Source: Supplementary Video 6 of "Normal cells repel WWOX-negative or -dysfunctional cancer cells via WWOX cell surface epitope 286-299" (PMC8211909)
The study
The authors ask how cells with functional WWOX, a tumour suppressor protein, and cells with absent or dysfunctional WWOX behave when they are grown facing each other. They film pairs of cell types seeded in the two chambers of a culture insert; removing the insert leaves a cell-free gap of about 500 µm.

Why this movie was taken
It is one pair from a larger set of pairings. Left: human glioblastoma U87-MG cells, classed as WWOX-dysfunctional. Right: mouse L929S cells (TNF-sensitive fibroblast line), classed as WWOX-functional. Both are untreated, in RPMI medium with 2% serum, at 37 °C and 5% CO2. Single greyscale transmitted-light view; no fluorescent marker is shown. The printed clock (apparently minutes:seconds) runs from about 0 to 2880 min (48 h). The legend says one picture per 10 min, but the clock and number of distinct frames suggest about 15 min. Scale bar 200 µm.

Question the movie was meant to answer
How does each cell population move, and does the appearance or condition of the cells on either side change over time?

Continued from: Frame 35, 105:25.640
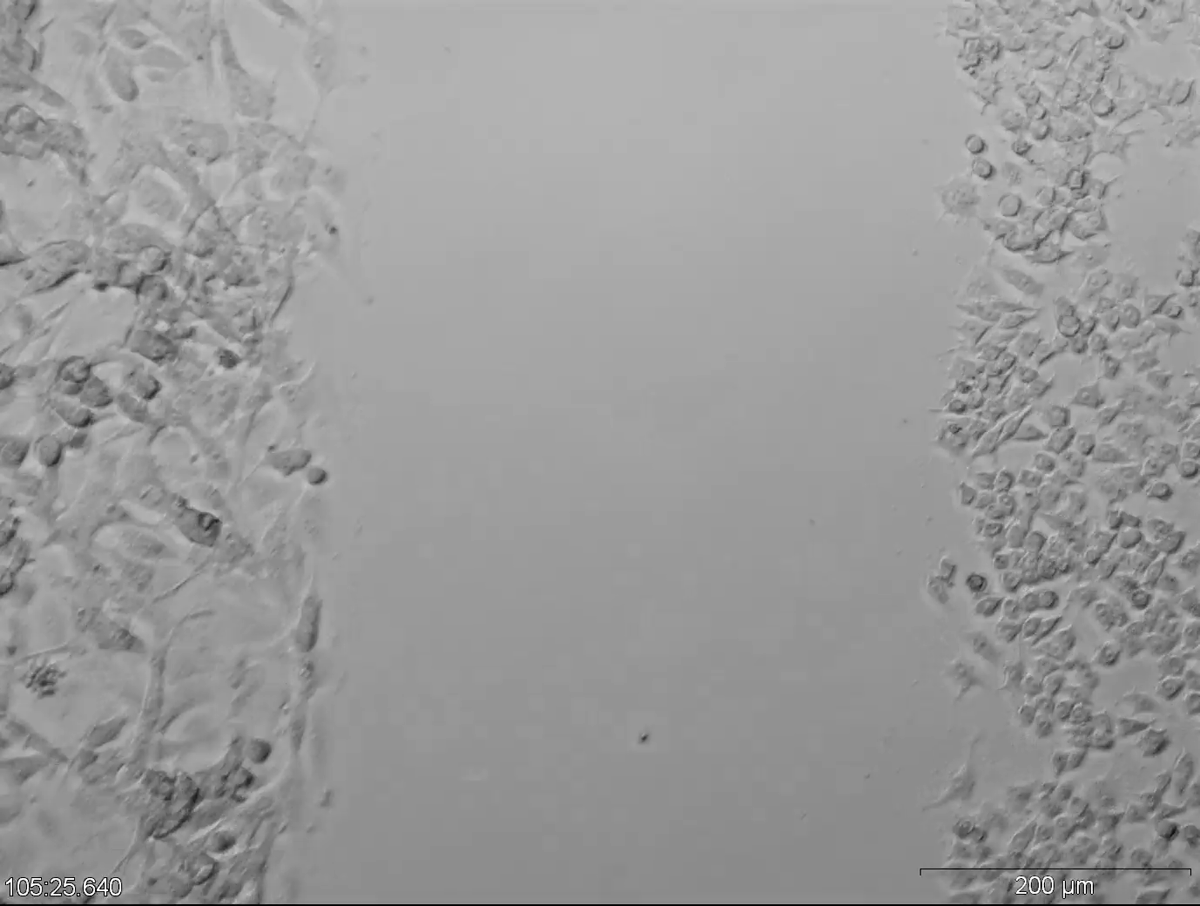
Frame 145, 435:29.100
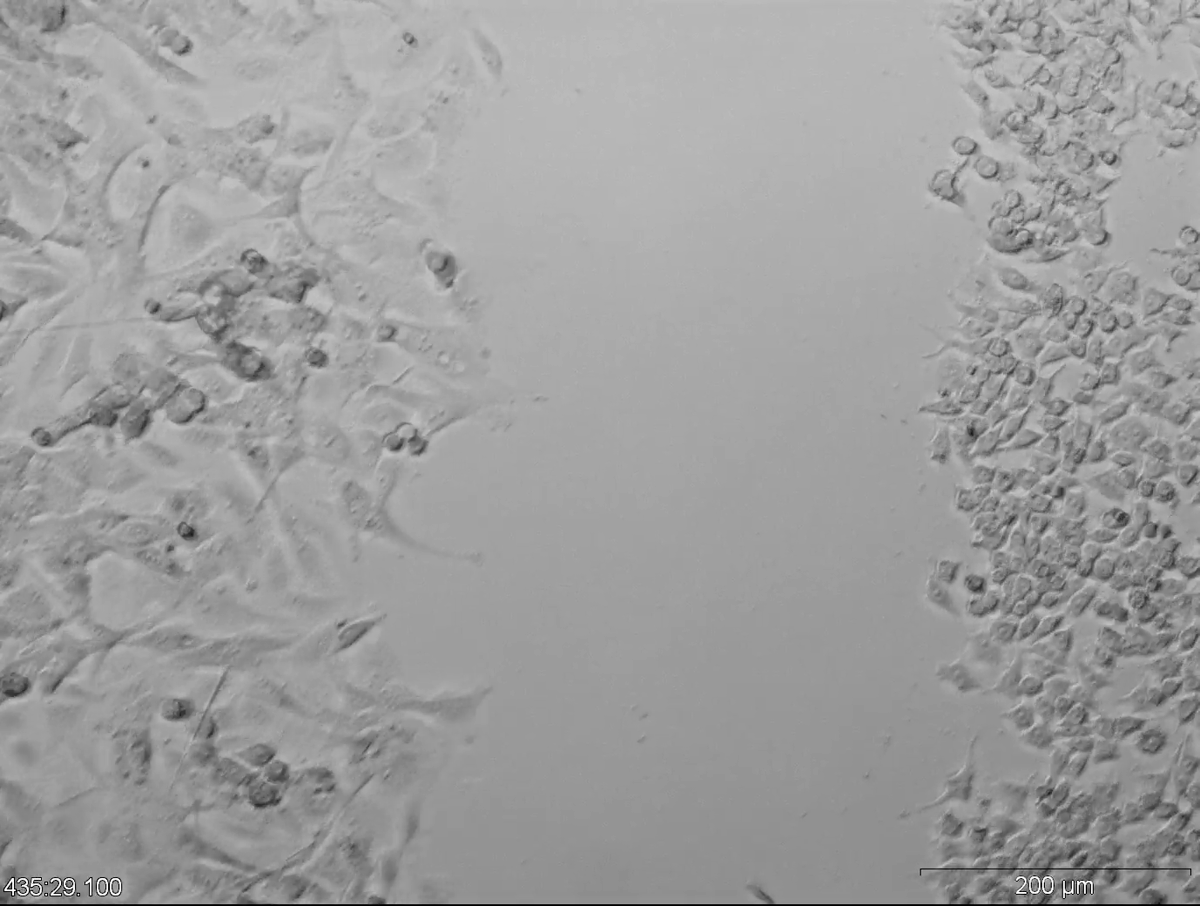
The U87-MG cells have switched from probing to migrating. Over 5.5 hours their front has advanced by roughly 60-120 µm, unevenly, or about 10-20 µm per hour. Border cells that lay parallel to the edge first spread thin lamellae, then many turned to send pointed processes into the gap. This fits front-rear polarity set by the free edge, with actin pushing forward and new adhesions giving traction. Flat cells fill the space behind, so the layer is spreading rather than shedding single cells.

The U87-MG cells also divide despite low serum. At the border, a flat cell rounds into a sphere about 20 µm across by 375 min and splits into two smaller, equal spheres by 405; with a round cell beside them, probably the lower member of the old pair, they make a trio of small bodies. The speed and even split favour cytokinesis over fragmentation. A second sphere at the upper front shows a central bar at 390 min, probably a metaphase plate, before turning lobed; its daughters cannot be followed. The capped teardrop cell did not simply recover, as I suggested: a compact dark body persists there, perhaps dying or engulfed material.

The L929S front has barely moved, but the sheet is filling in: bare ground within it shrinks from about a fifth to an eighth, as expected from spreading and some division. Its cells still extend processes, so the deficit is in net displacement, not protrusion, and there is no widespread deterioration.

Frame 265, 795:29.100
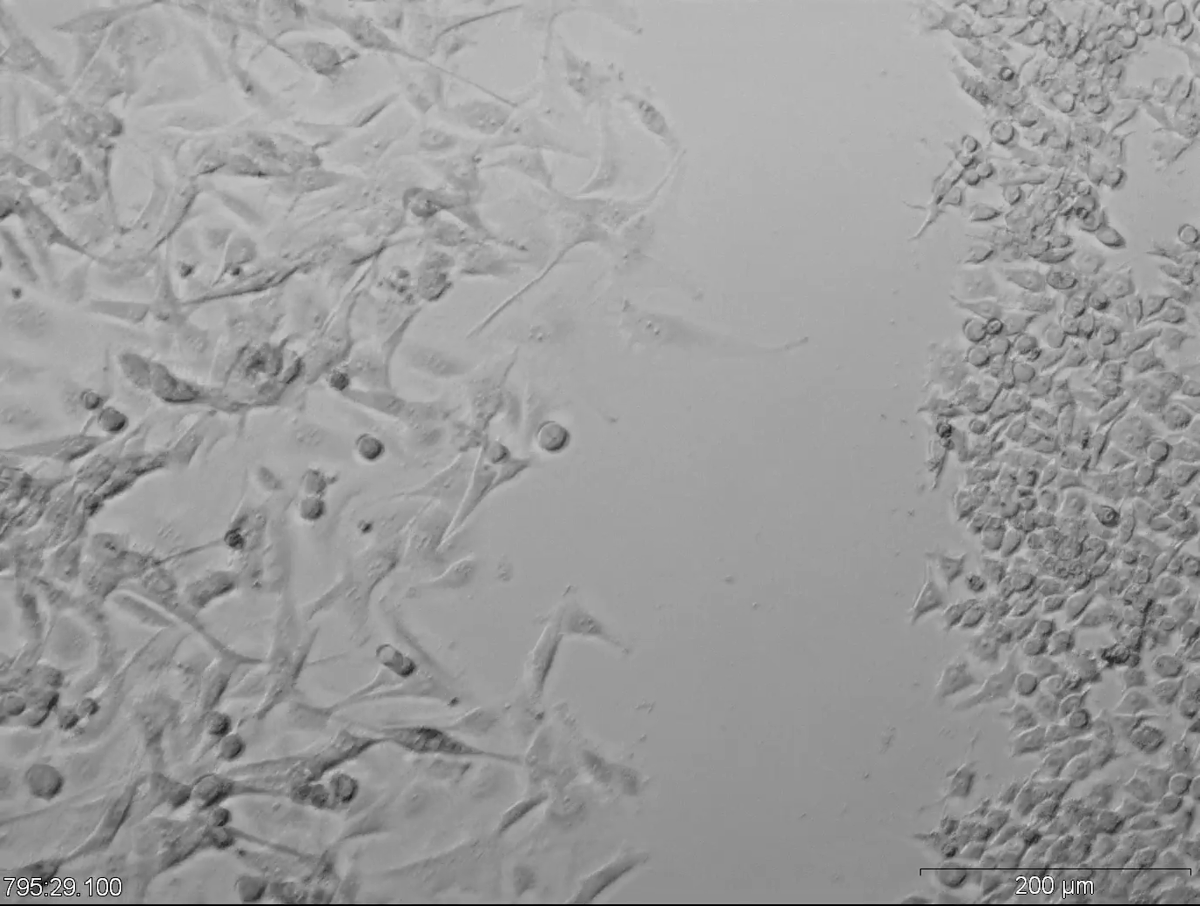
The U87-MG cells keep invading, now as a loosening stream of individually polarised cells. Over 6 hours most of their front advances another 60-130 µm, about 10-20 µm per hour, so the pace is sustained rather than accelerating. Long, tapered cells pull apart behind it and leave patches that look bare, and one leader appears detached, its tip about 90 µm from the L929S cells. Weak contacts and mesenchymal, actin-driven crawling would fit.

The U87-MG cells also divide: deeper in the layer, smooth round cells repeatedly give way to side-by-side pairs, one of them within 15 minutes at about 705 min, and another is now two-lobed, probably in cytokinesis. Division therefore adds cells despite low serum, though crawling moves the front. Many clumped round cells have dispersed or flattened, arguing against widespread death; one compact dark body persists, probably dead material.

The L929S front stays put while its sheet packs further, with bare ground down to less than a tenth. Its cells reshape their processes, notably in the small upper-front cluster, without net advance or contact with U87-MG cells. Behind the lower front, a dark, knobbly mass appears between about 570 and 645 min and persists, probably a few dying or dead cells, but there is no general deterioration.

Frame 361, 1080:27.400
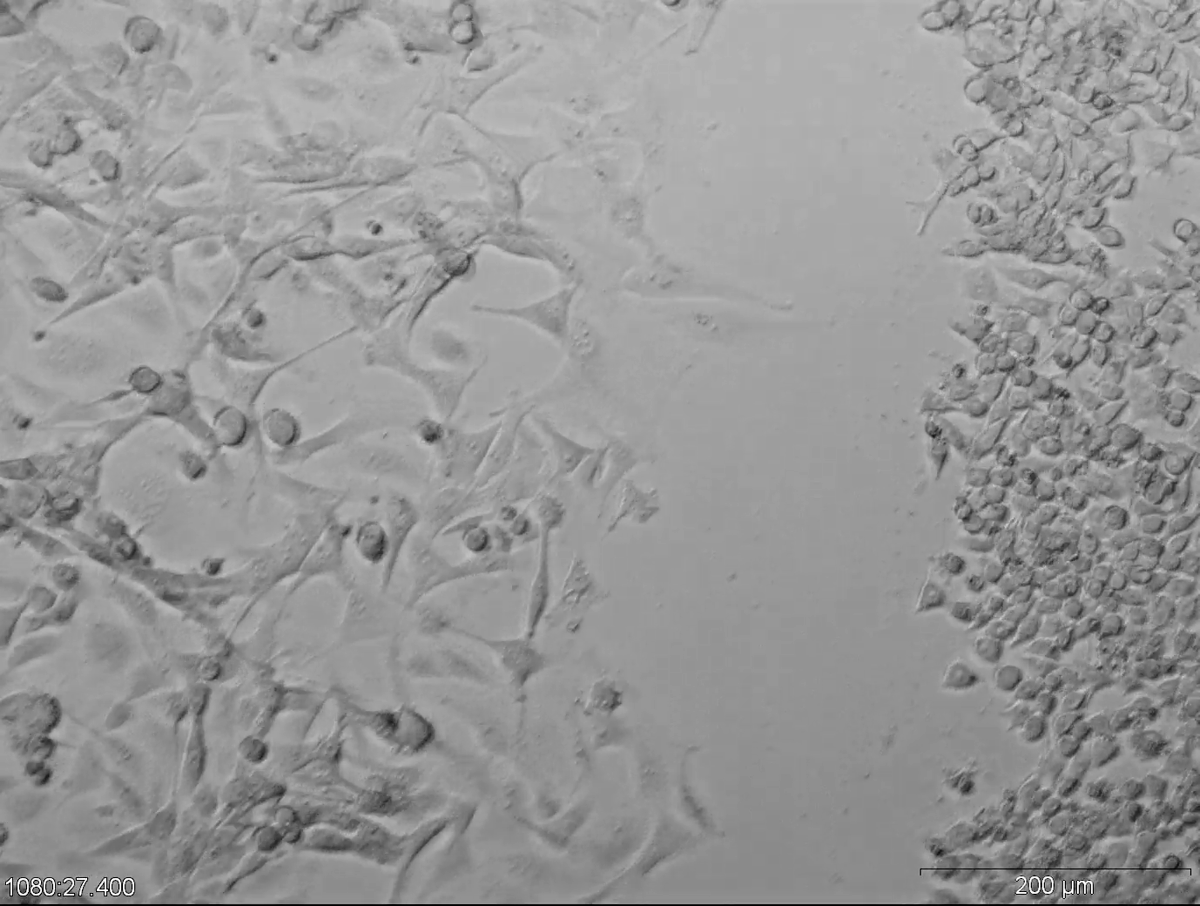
The U87-MG front is evening out rather than lengthening everywhere. Over 4.75 hours cells fill the central bay and the lower edge, gaining roughly 50-90 µm, while the upper front barely moves. The detached leader draws its body up behind its process: its tip gains only about 15 µm and ends about 90 µm from the L929S cells, while its nucleus moves about 40 µm forward. A second flat cell comes up alongside it, after first reaching out a thin tip. This fits protrusions that hold while contraction pulls the cell body forward. Several textured, ragged-edged cells at the front could be ruffling or blebbing.

Behind them, U87-MG cells draw into cords around large rounded patches, as expected when contractile cells stay linked while their neighbours spread outward. At least one patch is not bare: a faint granular oval in it is probably the nucleus of a very thin, widely spread cell.

Division continues, but not always cleanly. The two-lobed cell stays compact until about 900 min, then flattens by 930 into two adjoining cells, as daughters would. One side-by-side pair instead closes up into a single peanut-shaped body, still rounded and darker hours later, suggesting failed or delayed cytokinesis, or stress.

The L929S front holds and the sheet behind it is nearly full, with about 6% of it still bare. Two lower-front cells withdraw their processes, one becoming dark and lobed, and similar dark, knobbly cells grow more frequent through the sheet, an early hint of blebbing or death there.

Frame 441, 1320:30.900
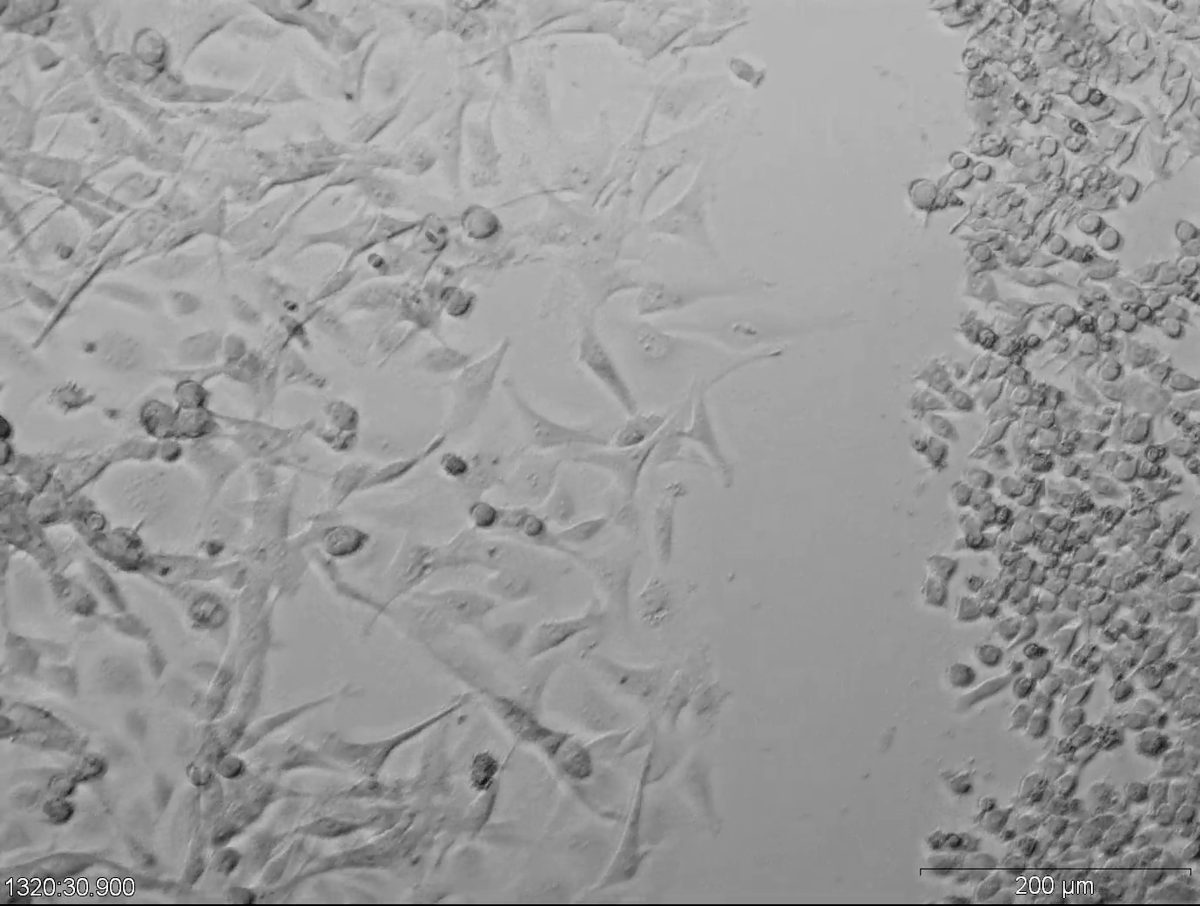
The U87-MG front is now catching up along its upper and central parts: cells there gain roughly 40-60 µm in 4 hours, while the lower edge nearly holds. The old leader pushes its tip forward by about 25 µm in the first hour, then holds it while the nucleus moves up behind, so the tip is now about 60 µm from the nearest L929S cell. Its advance therefore comes in steps, with protrusion gaining a grip before contraction brings the body along.

Deeper in the layer, the cords re-route. One diagonal link gives way as cells line up into a thick, straight band beside a widening patch, probably aligned by tension between linked cells. One large cell stays smooth and round for over 3 hours, then turns lobed; delayed division or blebbing death are both possible.

The L929S front still does not advance, and the sheet has stopped filling. One large round cell now protrudes from its upper cluster. More cells look rounded, dark and knobbly, well behind the front as well as at it; sharper focus may add to the contrast, but weakening adhesion with blebbing or early death probably contributes.

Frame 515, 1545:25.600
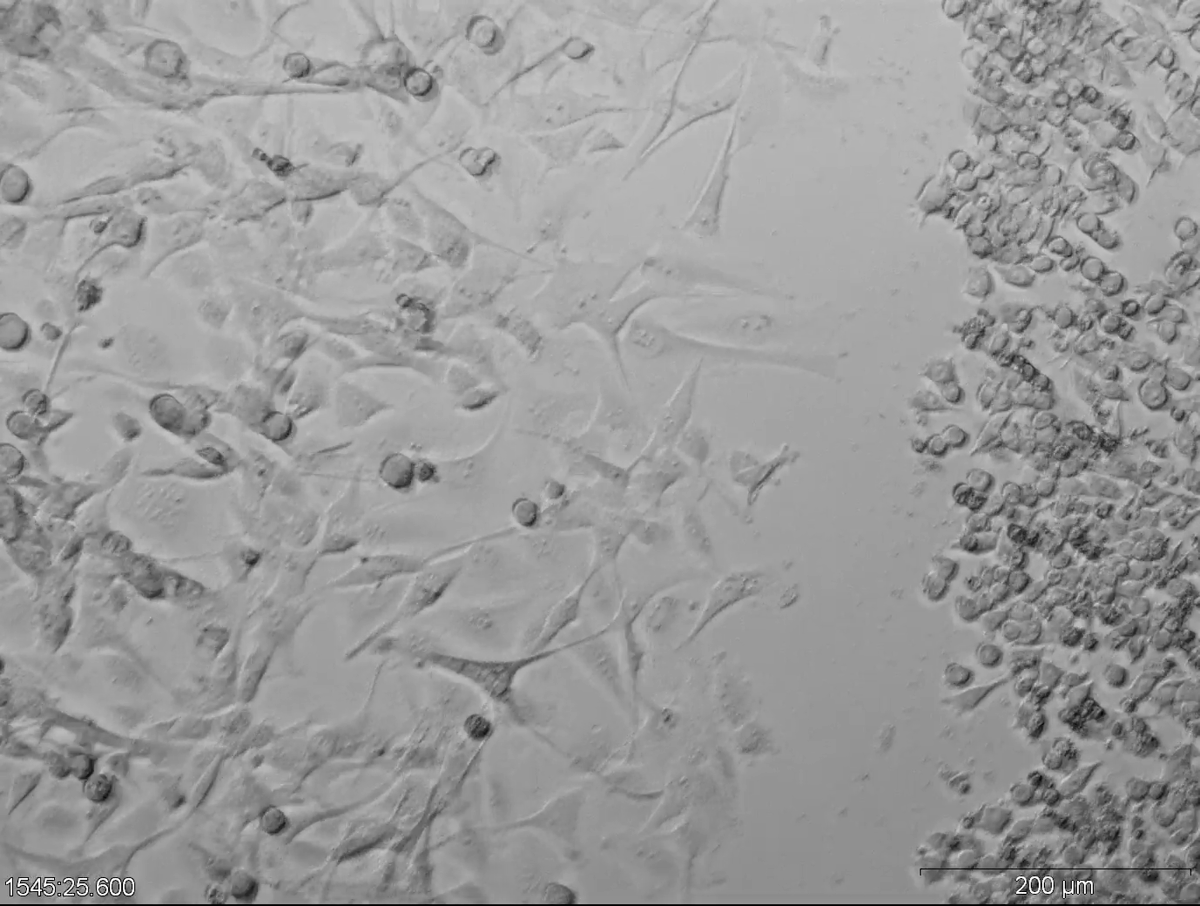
The U87-MG cells push forward where fresh processes find grip. Over 3.75 hours the upper front gains roughly 50-70 µm, a lower-central cell sends its leading end out by a similar amount, and a star-shaped cell breaks away between them. The two flat leaders instead trade turns: one extends and retracts while the other reaches out, leaving the nearest tip still about 60 µm from L929S. This fits actin protrusion with short-lived adhesions.

Behind them, the diagonal cord gives way and one cell gathers into a dark, triangular body with long processes, probably contracting after losing neighbours. The large lobed cell, as far as I can follow it, became smooth again and stayed round, so its blebbing was not promptly lethal.

The L929S front still holds, and the large protruding cell has flattened. Within the sheet, though, more cells are dark and knobbly, consistent with blebbing and possible early apoptosis. Cell-cell contact across the gap cannot explain this; secreted factors, crowding or low serum could.

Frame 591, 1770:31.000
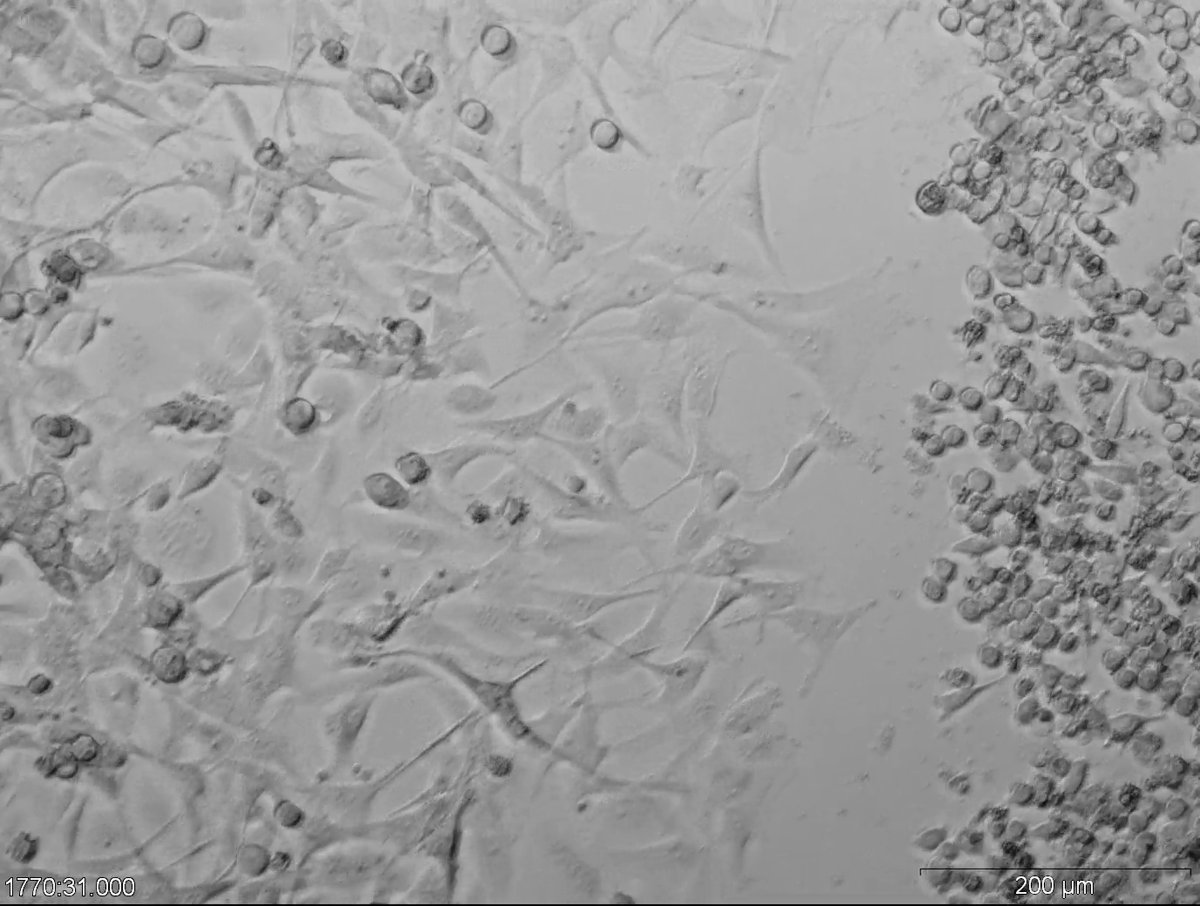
The U87-MG cells have narrowed the gap, led by a few flat cells rather than a united edge. Over 3.75 hours the two leaders, whose narrow tips had alternated, open into one very thin, broad sheet of lamella whose upper corner comes within about 50-60 µm of L929S. This fits actin-driven spreading along a whole edge instead of at one tip. A flat lower-central cell pushes its tip out by roughly 60-80 µm, while the lower edge barely moves. The star-shaped cell stretches into a spindle, then its leading end turns ragged, leaving granular fragments within about 30-35 µm of the L929S front. Retracting membrane or blebbing could explain this, but I see no clear cell contact.

Deeper in the U87-MG layer, a smooth rounded cell becomes an elongated, ragged cluster, consistent with vigorous blebbing and possibly early apoptosis.

The L929S front still holds, but its sheet is deteriorating. A pointed cell at its upper cluster rounds into a dark, textured body, more neighbours look rounded and separate, and dark, knobbly cells now lie throughout the sheet rather than only at its edge. Weakening adhesion with blebbing and probable early death would fit; since no contact is visible, soluble factors, crowding or low serum are likelier causes than touch.

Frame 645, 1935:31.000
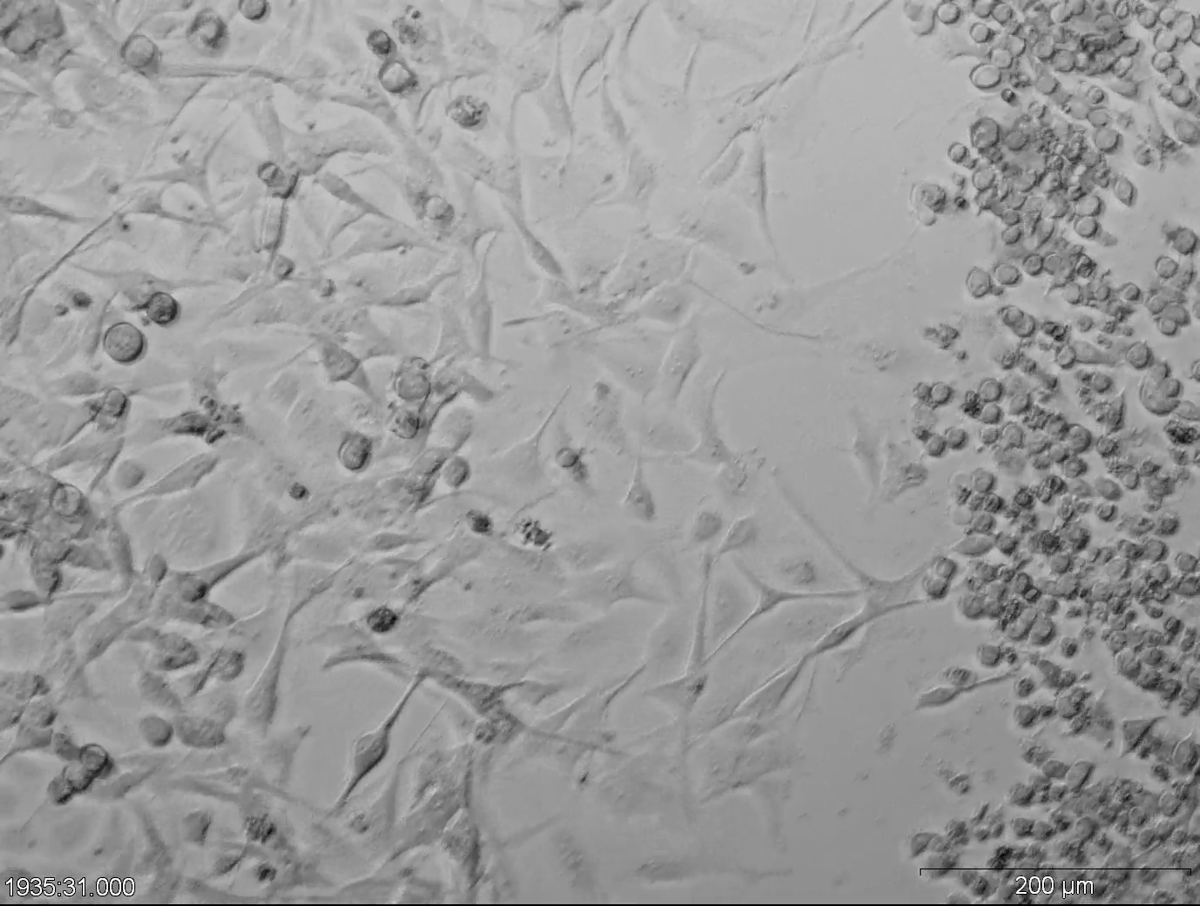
The U87-MG cells have now apparently reached the L929S front. Over 2.75 hours the lower-central leader sends a narrow process across the last 40 µm or so; its tip meets a pair of rounded L929S cells about halfway through and stays there while the cell body draws forward and branches. That fits a held adhesion, though transmitted light cannot prove membrane contact. The partner cells have neither moved off nor visibly broken down. Higher up, the ragged spindle pulls free and crawls to within about 10-20 µm of L929S, now a spiky body beside a granular patch, so it was not simply disintegrating. Above it, the broad lamella keeps spreading toward the front.

Deeper among U87-MG, several rounded cells flatten again, while one long-smooth cell turns knobbly within the last 30 minutes. The older ragged cluster persists as discrete beads, making apoptotic fragmentation likelier.

The L929S front holds, although dark, knobbly cells persist at every depth of the sheet. The dark, rounded cell at its upper cluster turns pale by 1920 min and bulges a smooth bubble by 1935, possibly late blebbing or lysis. It begins to pale while the nearest U87-MG process is still about 20 µm away, so visible contact did not start the change.

